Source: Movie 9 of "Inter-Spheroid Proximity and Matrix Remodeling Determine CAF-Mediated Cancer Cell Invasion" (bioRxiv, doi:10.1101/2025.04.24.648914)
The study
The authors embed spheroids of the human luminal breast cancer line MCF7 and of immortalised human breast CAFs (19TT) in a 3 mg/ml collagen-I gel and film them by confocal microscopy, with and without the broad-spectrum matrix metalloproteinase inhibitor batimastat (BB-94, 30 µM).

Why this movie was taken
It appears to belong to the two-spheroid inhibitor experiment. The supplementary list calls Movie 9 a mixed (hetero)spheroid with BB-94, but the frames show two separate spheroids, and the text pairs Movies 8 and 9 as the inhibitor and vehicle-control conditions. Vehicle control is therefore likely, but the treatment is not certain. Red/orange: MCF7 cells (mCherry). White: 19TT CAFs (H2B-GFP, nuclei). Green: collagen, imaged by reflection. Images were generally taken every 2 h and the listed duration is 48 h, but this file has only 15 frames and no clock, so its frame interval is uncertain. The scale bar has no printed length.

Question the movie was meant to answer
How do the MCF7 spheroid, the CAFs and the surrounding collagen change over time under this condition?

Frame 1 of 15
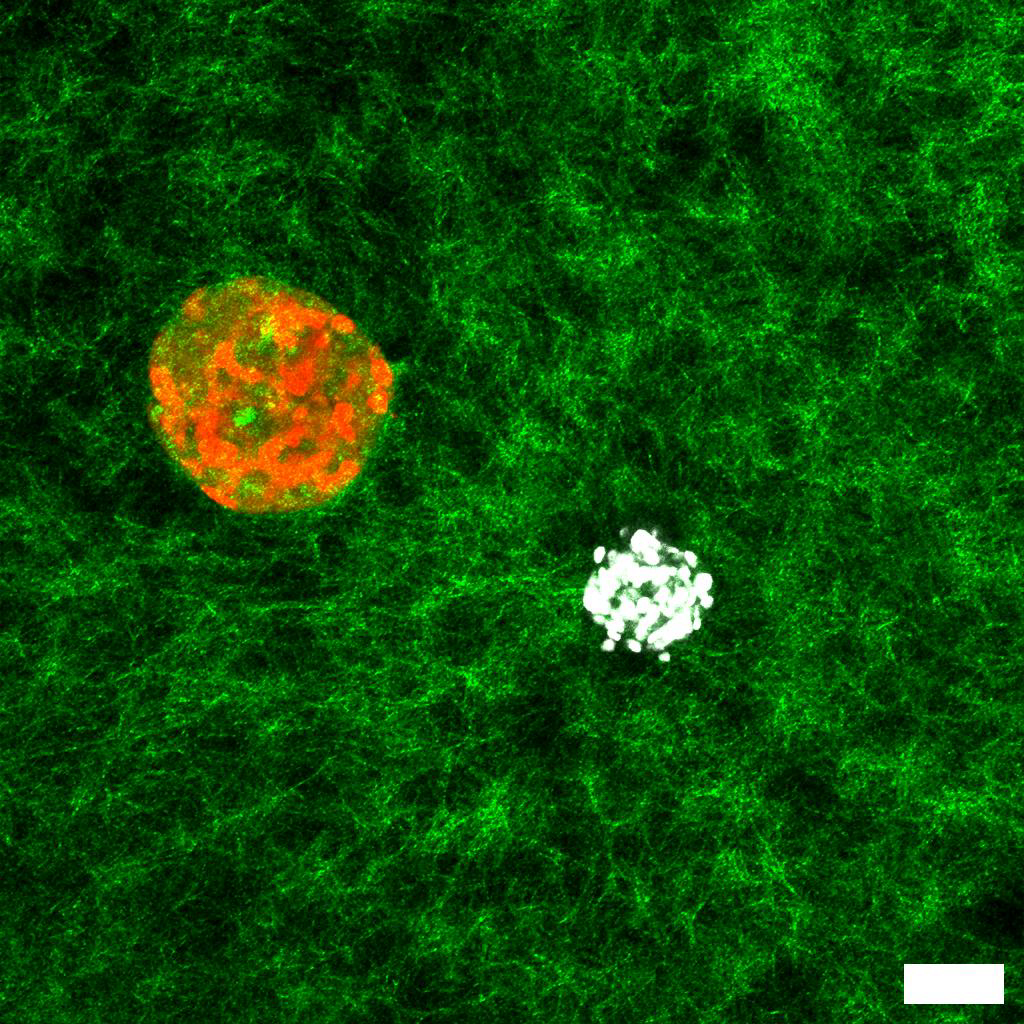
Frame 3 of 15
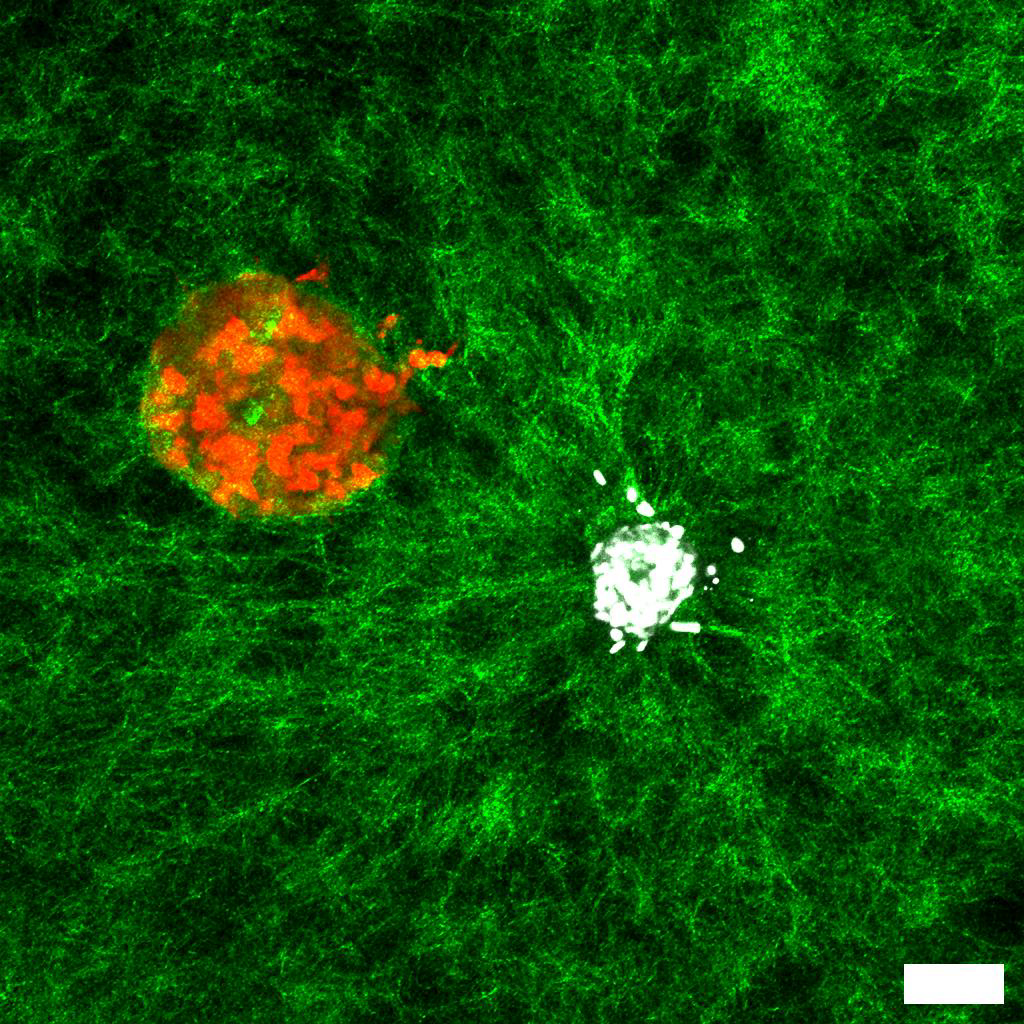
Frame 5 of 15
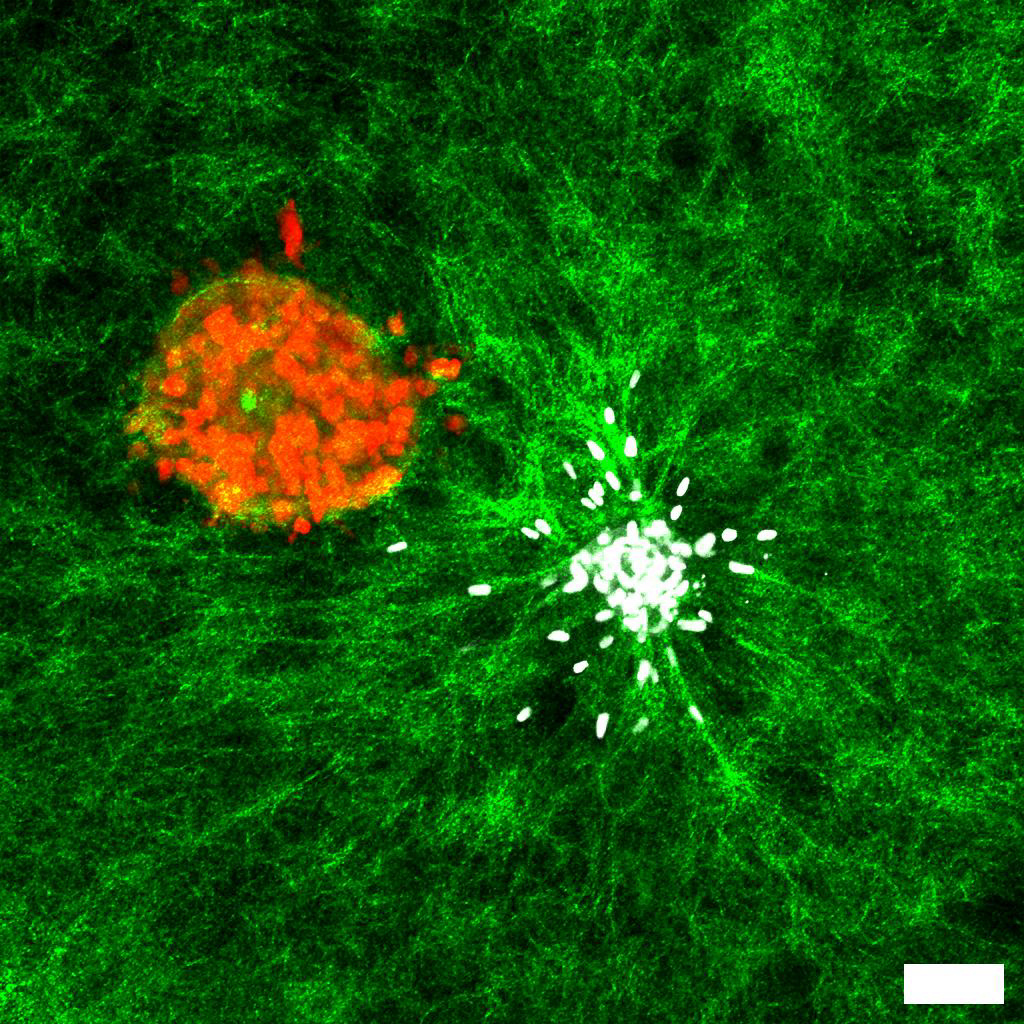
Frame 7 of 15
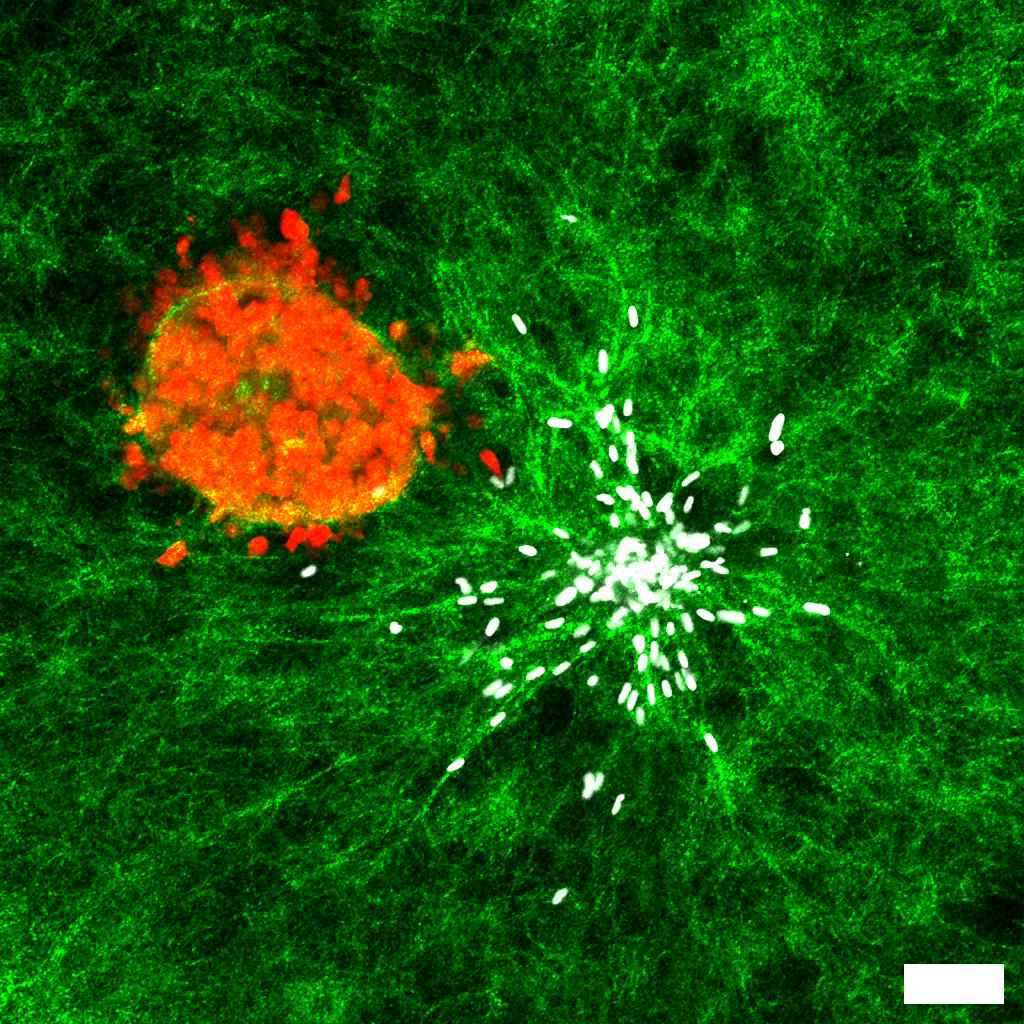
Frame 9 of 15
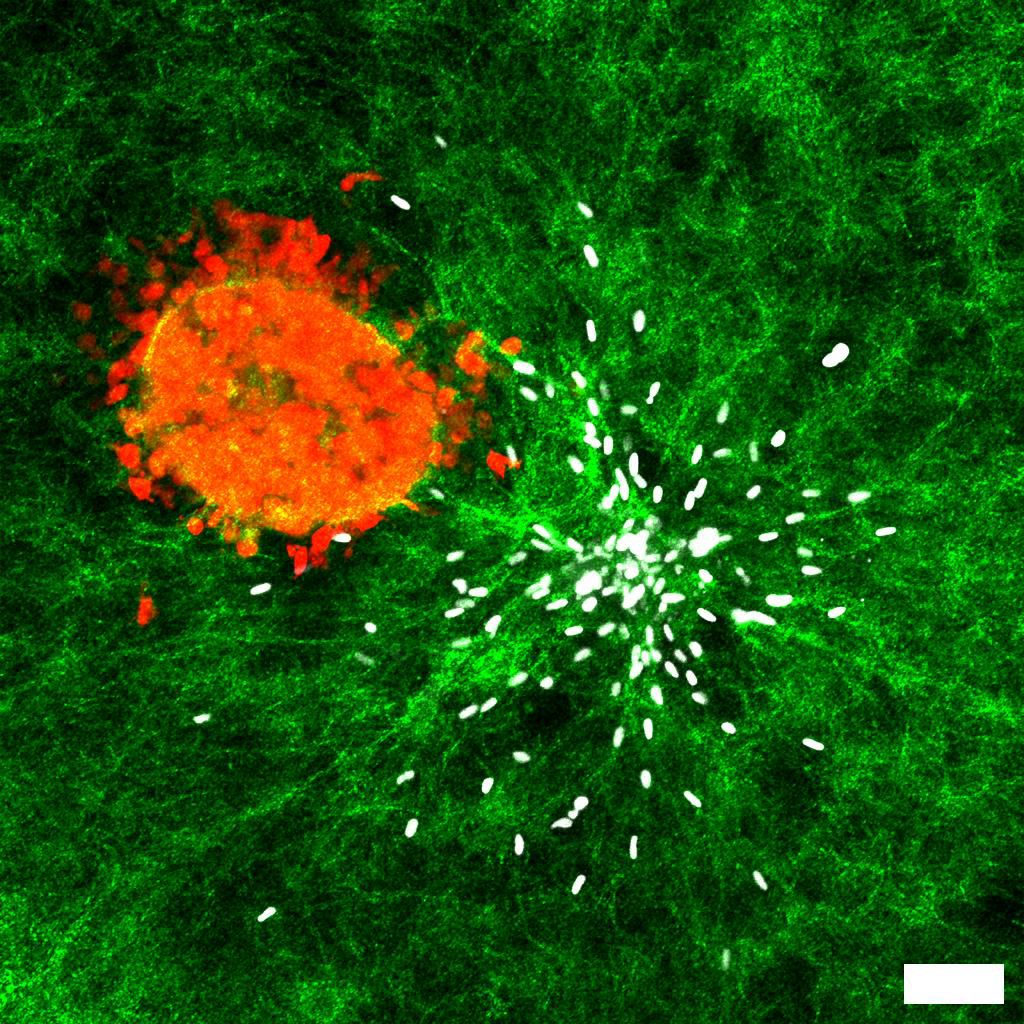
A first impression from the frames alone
A reflective shell keeps the outline of the original spheroid and separates a reflective core from a non-reflective MCF7 outgrowth. Frames show a faint reflective rim already at frame 1. It sharpens into a thin continuous arc by frames 9-15 while MCF7 cells occupy the space beyond it. The core inside carries fine reflective speckle, but the large lobes outside have mCherry with almost no reflection. This weakens note 0's suggestion that the internal reflection is simply a property of the cells, since outgrowth cells would then be expected to reflect too. Inference: the core may hold deposited or trapped matrix, and the arc may be a compacted collagen or basement-membrane-like shell that cells cross without dismantling. If MMPs are inhibited, a surviving shell would be expected, but an optical edge between thick and thin tissue is a serious alternative.

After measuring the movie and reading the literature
Spheroid's original outline persists as bright arc
In one film, as a breast cancer spheroid sheds cells into collagen, a thin bright line forms along part of its starting outline and stays put while the cancer-cell signal spreads well beyond it; squashed collagen is the likeliest cause, but no stain was made and the red and green images may not show the same depth.

The deciding tests, a matrix stain and z-stacks of both channels, cannot be run on these files, so what the line is made of and whether cells cross it are untested.

What is seen is this. In one MCF7 spheroid, on the side away from the fibroblasts, a thin reflective line stays 117-126 pixels from the starting centre in 15 of 15 frames while the cancer-cell edge moves from 118 to 211 pixels. At first it is only a step from brighter spheroid to darker gel. It exceeds the core control from frame 6 but the gel control securely only from about frame 12. It is clean over about 100 degrees and patchy elsewhere, so it is an arc rather than a complete shell.

The bright core and dim outgrowth are real here (109 against 51) but do not show two kinds of matrix. The core was bright at frame 1 and hardly depends on mCherry. Pixels under outgrowth cells are close to collagen beside them in frames 7-13. None of 5 other movies convincingly shows the contrast, and Movie 8 reverses it.

Arcs with red beyond them appear in 2 of 5 other movies, vehicle Movie 8 and untreated Movie 3, and are not clear in the two MCF7-alone movies. Fig. 5A shows this sample as batimastat. Loss of the line in Movie 3 would fit protection by the inhibitor, but Movie 8 argues against a specific effect.

The largest doubt is depth. Cancer-cell areas came from maximum projections and collagen from central planes; how composites were built is not stated. In Movie 11 red lies over persistent collagen fibres from frame 1 (NCC 0.76), so its channels cannot mark one plane. In Movie 9 the outlines agree at frame 1, texture under the outgrowth changes like the core, and newly covered pixels dim more than neighbours. These lean towards cells in the same plane but are weakened by dim signal and moving gel.

My preferred reading, about even odds, is gel collagen compacted at the spheroid surface, as published for MCF-10A spheroids (PMC6868165). Against it, this interface hardly moves outward, and Fig. S4 reports no remodelling around MCF7 alone. BB94-limited perforation of a stained shell is also published (PMC9498339). The preprint shows the arc in Fig. 5A without comment. What is left as new is narrow: in one treated spheroid, a line persists at the old boundary with cancer-cell signal beyond it.

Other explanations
1. Plane mismatch (about 35% as the main reason red appears beyond the arc; can coexist with a real arc). For: maximum projections are used for MCF7 area and central planes for collagen; how composites were built is not stated. Movie 11 at frame 1: red reaches about 175 px while smooth cell-like green texture stops at about 120-135 px, and collagen under red keeps its pattern (next frame NCC 0.76, open gel 0.84, scrambled 0.33; after 4 frames 0.64, with core 0.38). Against in Movie 9: red and green edges agree at frame 1; late texture under the outgrowth changes as much as core (0.48-0.51 vs 0.43-0.48) and more than open gel (0.61-0.72); newly covered pixels dim more than the collagen beside them (frame 1 to frame 11: 59 to 41, beside 54 to 46). Dimness, moving gel and a longer frame interval weaken these tests.
2. Optical interface or shadowing (about 25%): refractive edge and thick-tissue scatter. For: core signal independent of mCherry, present at frame 1, differs between movies. Against: the line sharpens at one position.
3. Basement-membrane-like or newly deposited shell (about 10%): possible, no stain.
4. Trapped or deposited matrix filling the core (under 10%): core already bright at frame 1, pattern not repeated.
5. Drift or focus change as cause of the fixed position (under 5%): drift about 7 px; focus was judged by eye, not measured.

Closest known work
Nearest: PMC6868165 (opened in passages). MCF-10A spheroids in 2-4 mg/ml collagen form a dense circumferential collagen layer at their edge, absent just after embedding, attributed to growth-driven compression. Same: growing breast spheroid, collagen I, edge line appearing with time. Differs: SHG imaging, non-tumour line, no CAFs, no MMP inhibitor, layer at the spheroid edge. Left as new: the line stays at the old boundary with cancer-cell signal beyond it.
PMC9498339 (opened in passages): spheroids encapsulated by stained basement membrane perforate it; BB94 cuts hole size by 63% and reduces invasion. Differs: added membrane, no CAF spheroid.
PMC8887745 (abstract opening only): tangential fibres disfavour invasion.
PMC2519089 (abstract opening only): collagen I as MMP-dependent barrier to ovarian cancer cells.

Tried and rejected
Core as trapped matrix: unsupported, since core brightness exists at frame 1 and 0 of 5 other movies convincingly share the pattern. Red leaking into green: not seen, green does not rise with red at frame 1. Cells as dark reflectors: red and adjacent gel are close in frames 7-13; frames 5-6 are darker in red (28-29 vs 39-40) but have few pixels. Texture persistence as proof of same-plane cells: detects static collagen under red in Movie 11, not decisive in Movie 9; the frame 1 to 15 version had little power, as even uncovered gel reached only 0.44 against 0.39 random. MMP-inhibitor specificity: not supported, vehicle Movie 8 also has arcs. Frame interval not measured; by-eye matching to Fig. 5A suggests roughly 4-5 h per frame.

